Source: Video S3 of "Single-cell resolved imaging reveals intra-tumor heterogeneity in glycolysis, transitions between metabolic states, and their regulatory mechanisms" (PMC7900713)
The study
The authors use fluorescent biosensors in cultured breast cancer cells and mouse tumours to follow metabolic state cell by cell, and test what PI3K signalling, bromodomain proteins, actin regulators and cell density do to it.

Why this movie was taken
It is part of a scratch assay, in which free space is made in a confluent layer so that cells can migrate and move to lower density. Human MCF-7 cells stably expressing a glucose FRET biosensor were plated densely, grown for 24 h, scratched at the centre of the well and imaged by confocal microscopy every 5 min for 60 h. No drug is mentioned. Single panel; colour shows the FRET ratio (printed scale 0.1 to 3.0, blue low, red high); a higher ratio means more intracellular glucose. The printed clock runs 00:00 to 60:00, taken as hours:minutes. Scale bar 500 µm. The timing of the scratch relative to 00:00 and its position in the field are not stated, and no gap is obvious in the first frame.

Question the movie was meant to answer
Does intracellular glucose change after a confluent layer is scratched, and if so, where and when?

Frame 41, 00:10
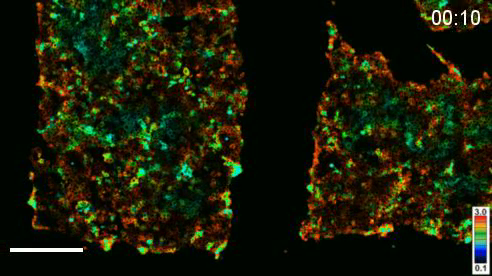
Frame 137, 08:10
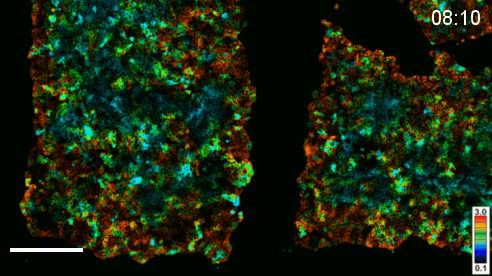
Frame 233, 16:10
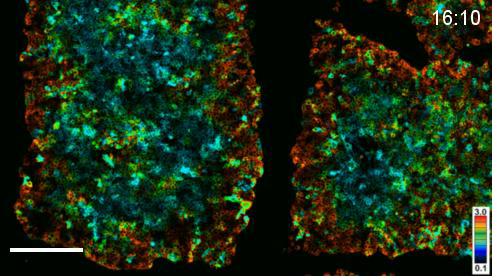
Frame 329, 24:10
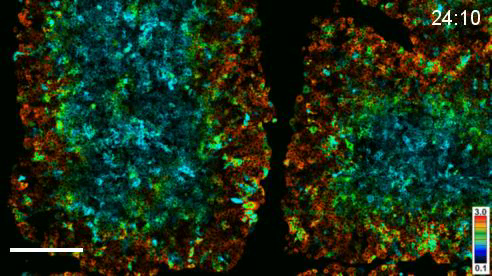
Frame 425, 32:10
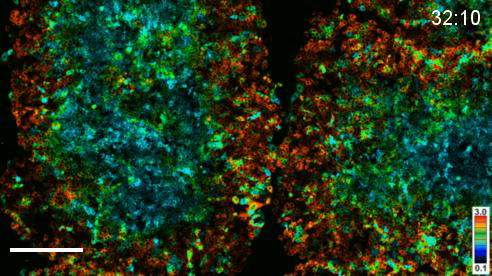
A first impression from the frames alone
The band's inner limit stays with the same cells while the front moves away. Seen: by 16:10 the high band ends among cells that lay about 150-200 µm from the original cut. As the front advances over the next ~15 h, the band deepens outward, while its inner limit stays beside the same landmark clusters. Inference: a signal with a fixed range from the free edge should keep its distance from the moving front, so it fits poorly. The zone may instead be set early, by an initial tension or signalling wave, by the depth of cells recruited to spread, or by the density threshold reached. A mid-scale belt between core and band suggests graded rather than all-or-none commitment. Edge-high glucose is the expected result; a limit fixed to particular cells is the less obvious part.

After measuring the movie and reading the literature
High-glucose zone's back boundary lags the moving front
In one scratched sheet of breast cancer cells, the back boundary of the high-glucose zone stayed on average near the same cells at three of four edges while the front moved away, but it was not fixed everywhere and why it lies there was not tested.

The claim that survives is an average one, at three of four edges in one movie. What speaks against a strictly fixed limit comes first. At the bottom edge of the left island the limit moved outward faster than the front between 8 and 20 h. Along the other three edges only 9 of 21 short strips had a nearly still limit, 6 moved inward and 6 moved nearer to the front's speed. Of 144 tissue patches near the limit, 40 changed between high and low from 8 to 30 h (all). The weaker green belt creeps inward.

Still, averaged along each of three edges, the first reader's picture holds. Fronts advanced about 4-7 µm/h from 8 to 32 h and limits 0.2-1.1 µm/h. The distance between them grew from about 180-255 to 270-400 µm, and the front outran the limit in 16 of 21 strips. Tissue at the left limit moved about one cell width in a day while tissue near the front moved about 100-140 µm. Brightness does not create the contrast.

A signal of fixed range from the moving edge therefore fits poorly. The reader's proposal of early setting is untested. The limit lies near where the sheet stops being stretched, and tissue there hardly moves, so being fixed to cells, to the dish or to the start of spreading cannot be told apart. The band is partly a remainder: redness rose everywhere by 0:05, then disappeared from the core while staying at the edge. That suits the paper's finding that crowding lowers glucose, my preferred but inferred explanation. Stretch at the limit kept rising and redness did not consistently follow stretch, which count against a simple threshold. After contact the limit retreated toward the seam, so the state is reversible. Cell area, raw ratios, nuclear tracks and early inhibition would be needed; none is available here.

The source paper plots much of this. Its barrier-removal kymograph shows a nearly level inner limit behind a climbing front, its scratch kymograph shows slow drift, and its front-aligned version shows a deepening layer. The passages read describe a 200 µm layer. In MDCK sheets a related metabolic gradient spreads backward. What remains new is modest: the limit measured against the tissue, and the finding that it is uneven.

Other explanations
(1) Fixed range from the moving edge: about 8% as the sole rule. Against: depth grew by about 90-150 µm at three edges, shrank at the fourth, and the band outlasted closure by about 25 h. For: 6 of 21 strips moved nearer to front speed. (2) Early commitment by a tension or ERK wave, then independent of density: about 20%; untested. For: limit in place by 8-12 h when stretch was small. Against permanence: 40 of 144 patches switched by 30 h, and the limit retreated toward the seam by about 110 µm (left) and 75 µm (right) from 32 to 56 h. (3) Fixed in the dish, such as damage or medium: about 10%; cells at the limit barely move, so dish and cell coordinates coincide. Pure damage is disfavoured by the barrier-removal kymograph. (4) Brightness or display artefact: about 7%; matched-brightness contrast and loss of edge signal in 0 mM glucose argue against. Monotone-fit R2 could not separate cell position (0.91-0.96), stretch (0.87-0.96), dish position (0.93-0.97) and, at the outer edge, distance to front (0.94; 0.91 and 0.85 elsewhere).

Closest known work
Nearest: PMC7900713 (source, opened): same assay; plots the near-level limit, describes a roughly 200 µm layer. Next: PMC7591531 (opened in part; MDCK barrier removal): glucose uptake and redox gradients with large spread cells at the edge; cell perimeter best predicted redox. Same: metabolism follows spreading. Differs: changes spread backward between 4 and 24 h and uptake rises throughout, whereas here the strong band does not spread inward on average at three edges and core signal falls. Left as new: only the cell-referenced measurement of the limit, and its unevenness. PMC6110746 and PMC3167843: abstracts only; leader territory by force transmission, and free space versus damage; no metabolism.

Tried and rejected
Stage drift (core under 0.5 px in x); brightness artefact (matched bins); flow error (synthetic stretch within 0.04 px, landmarks mixed). Choice of colour cut was not rejected: it changes the limit's speed. Fits to separate stretch, cell position and dish position failed. The strip, patch and fourth-edge tests narrowed the claim to an edge average. Direct cell density was not attempted at 6.8 µm/px. The method does detect a moving limit: retreat after closure.

